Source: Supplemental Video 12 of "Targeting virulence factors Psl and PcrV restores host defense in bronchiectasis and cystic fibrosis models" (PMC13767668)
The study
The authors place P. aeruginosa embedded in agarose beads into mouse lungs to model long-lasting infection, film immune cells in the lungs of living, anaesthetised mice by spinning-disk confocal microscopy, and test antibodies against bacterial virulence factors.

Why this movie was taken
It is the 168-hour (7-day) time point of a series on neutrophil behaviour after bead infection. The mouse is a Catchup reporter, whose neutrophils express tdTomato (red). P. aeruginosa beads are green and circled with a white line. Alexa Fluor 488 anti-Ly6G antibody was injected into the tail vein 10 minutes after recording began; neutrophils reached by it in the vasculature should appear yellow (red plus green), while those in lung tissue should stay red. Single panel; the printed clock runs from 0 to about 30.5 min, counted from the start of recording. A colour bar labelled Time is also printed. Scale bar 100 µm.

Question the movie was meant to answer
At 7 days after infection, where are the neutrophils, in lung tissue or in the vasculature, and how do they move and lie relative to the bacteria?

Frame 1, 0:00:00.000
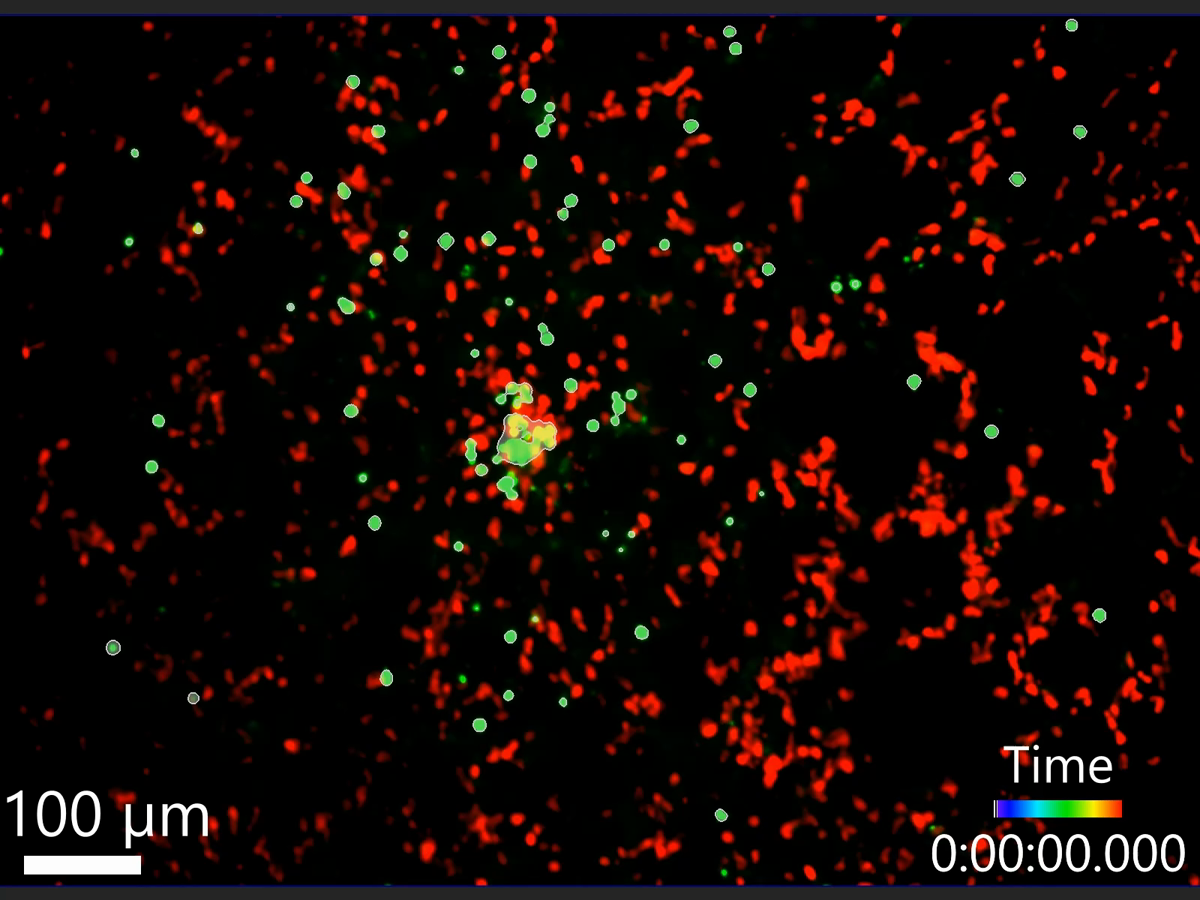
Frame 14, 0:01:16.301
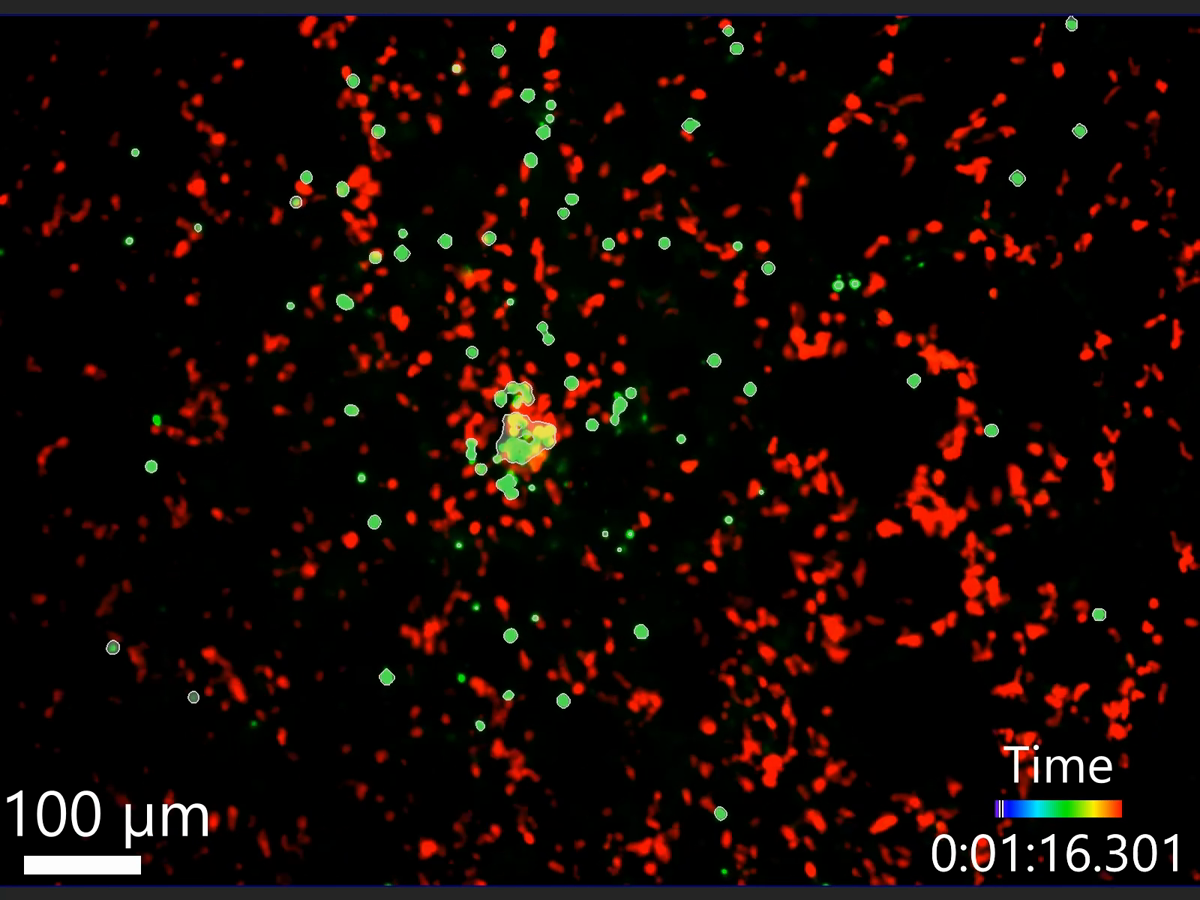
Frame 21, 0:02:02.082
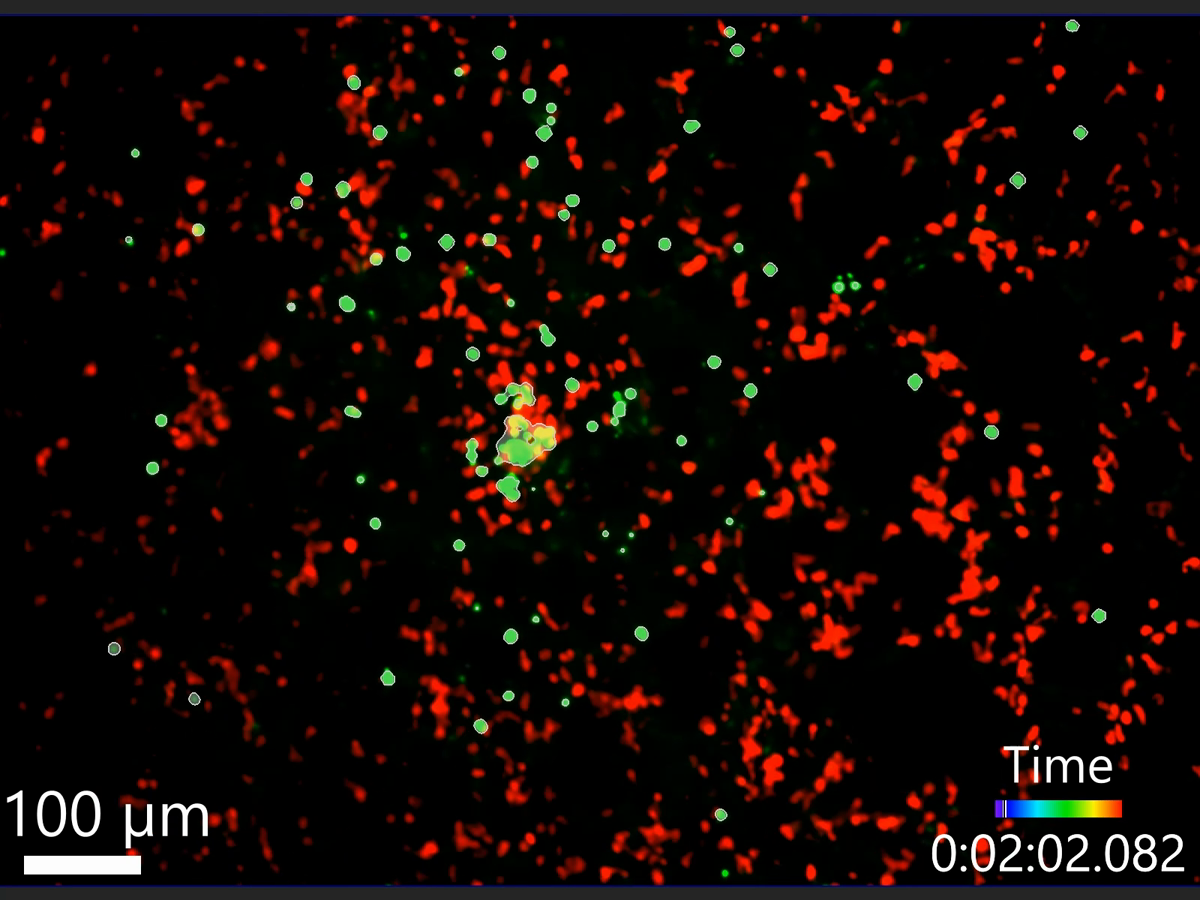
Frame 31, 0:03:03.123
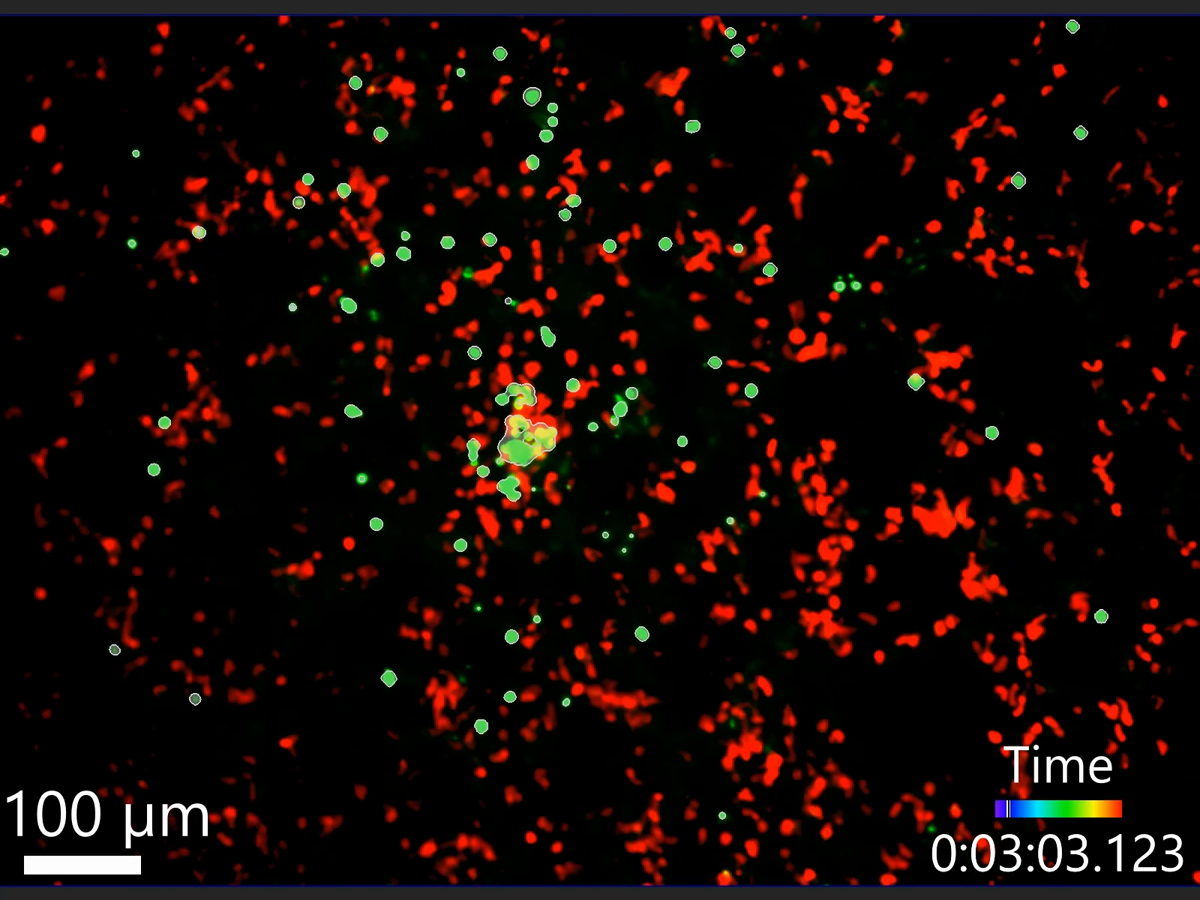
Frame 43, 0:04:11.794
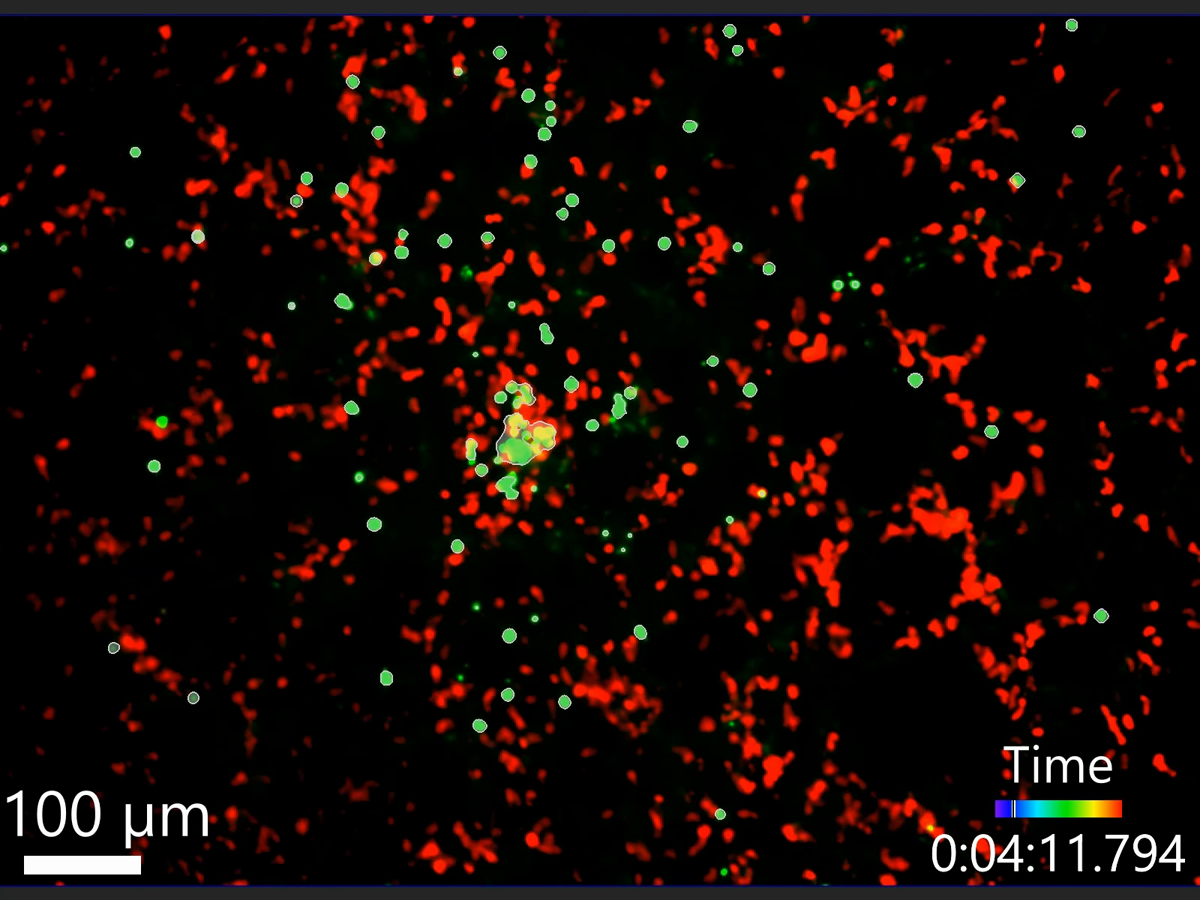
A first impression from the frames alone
Anchored neutrophil groups far from the main cluster stay unlabelled and slowly reshape without dispersing. Seen: both groups hold their place from first to last image and stay tdTomato-dominated while labelled cells pass. The airspace-edge group is a curved row early, a compact lobed mass around 14-17 min, then an oblique two-lobed group after about 21 min, so its cells probably rearrange around a fixed anchor. No bacterial focus of matching size is visible in the group. Inference: small persistent tissue clusters around hidden bacteria, a dead cell, fibrin or local damage, or a plugged capillary excluding antibody. Neutrophil clustering at damage sites is known; such sites in a day-7 lung would mean retention is not set only by visible bacteria.

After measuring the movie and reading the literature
Low-label neutrophil groups persist away from visible bacteria
In one mouse lung seven days after infection, two small groups of neutrophils about 50 and 90 micrometres from the nearest visible bacteria held their place for half an hour, kept changing shape and took up little of an antibody injected into the blood.

Seven days after bead infection, anti-Ly6G was injected into the blood to tell vascular from tissue neutrophils. The first reader noticed two red groups away from the main bacterial cluster. Two of two are real.

What cannot be tested comes first. No vessel dye was used, so 'outside vessels' is inferred, and the cause of retention is unknown.

The airspace-edge group (A) holds its centre within about 5 px over 301 frames and the arc core (B) within about 4 px, though B shrinks by a quarter. Label is low but not zero. A's green steps up with injection, rises slightly to 27 and ends at 15; B ends at 12; both remain above baseline. Two cells close beside A climb to 70 and 63. This local control is the strongest evidence, but concerns A only. Neutrophils at the main bead cluster are equally low. The outline changes from row to mass to two lobes while bead drift is at most 0.4 px and neighbours stay steadier.

The groups are not unique: 25 of 31 listed lasting regions are low-label, while 6 are labelled. Standing still therefore does not by itself prevent labelling.

Video S2 proves to be the same field: 50 of 65 bead spots register, none when mirrored. A is present through its two hours, more than chance allows (0.08% of boxes). B and C always contain red but were not tested; D and F do not last. S2 probably came before S12, which would make A at least about 2.5 h old. Over S2, however, A shifts relative to the beads, so a fixed anchor is shown only for the half hour of S12. This is one field, with no independent repeat.

S2 also carries a macrophage dye. A blue body sits within A's outline in 90% of 41 sampled frames, but chance gives p = 0.11, and the two other groups tested show no excess. It is a lead only. Beads were also closer to A early in S2, so bacteria may still matter.

Best reading: tissue neutrophils rearranging at stable sites, about 65% for A. A plugged capillary remains possible at about 20%.

The paper says most day-7 neutrophils are vascular; the passages read do not describe these groups, and its figures could not be opened. Low-label area exceeds strongly labelled area here, but area is not cell number. The nearest opened work has neutrophils gathering around particle-laden macrophages. What is left as new is the day-7 infected setting and the persistence: a new case of a known kind.

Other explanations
On position (shares with the 65% for A):
1. Non-perfused or plugged capillary excluding antibody: about 20%. For: packed cells, no vessel dye, and the field is vessel-rich. Against: two cells close beside A label, labelled cells cross its image, the group is about 35 x 30 µm and its outline keeps changing. Crossing in a 50 µm projection need not be contact.
2. Weak label masked by crowding or clipped red: about 7%. For: R is at or above 250 in 23% of cell pixels, R medians are 235-251 in A and B, and green never returns to baseline. Against: green is not clipped there and a labelled cell crossing A shows as yellow.
3. Macrophages or MoMs holding tdTomato debris rather than neutrophils: about 8%. For: some lobes exceed one cell, and blue dye lies in A in S2. Against: S2 shows several cell-sized bodies.

On reshaping: focus drift or projection, about 5%. Against: bead drift at most 0.4 px and steadier neighbours. Local depth change of A alone is not excluded.

On the anchor, a separate question: bacteria out of the imaged depth or the beads nearby in S2, about 30%; macrophage or debris, about 20%; damage, fibrin or no specific anchor, about 50%.

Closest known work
Nearest opened: PMC12594175 (passages). Intravital lung work: neutrophils gather within 30 µm of particle-laden alveolar macrophages, and enter alveoli near deposition hotspots. Same: focal neutrophil groups, PKH-labelled macrophages. Differs: acute sterile particles, hours after inhalation, vascular-labelled neutrophils. Left as new: low-label groups at day 7 of bead infection, followed for 30 min (A probably 2.5 h).

PMC8089477 (opened, passages): intravascular neutrophil clusters in lung microvessels in the first hour after systemic E. coli. Differs: vascular and acute.

PMC11493610 (opened, passages): review; swarms may be transient or persistent at infection or damage. No matching lung case in the passages read.

PMC12077900 (abstract only): neutrophil retention reducing lung capillary flow; supports the capillary rival.

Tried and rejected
Macrophage-centred anchor: not significant, A p = 0.11, B 0.28, C 0.38.

Lasting for 2.5 h as a property of all groups: not supported; D and F fail in S2, B and C were untested against chance.

Strictly fixed anchor in S2: not supported; A shifts relative to the beads. The tracker merged the two beads beside A, so their distances are approximate.

Hidden bacteria inside A: a small green excess before injection (3.8); blob median 0.0 against -1.9 in 422 others, within their range, with compression stripes. No evidence, not excluded below the imaged depth.

Global drift: rejected.

A and B as exceptional: rejected in part; 25 of 31 lasting regions are low-label.

S2 end to S12 start: unknown. S12 frame 1 correlates best with late S2 (0.31, against 0.14-0.17 up to S2 frame 161), so S2 probably came first.

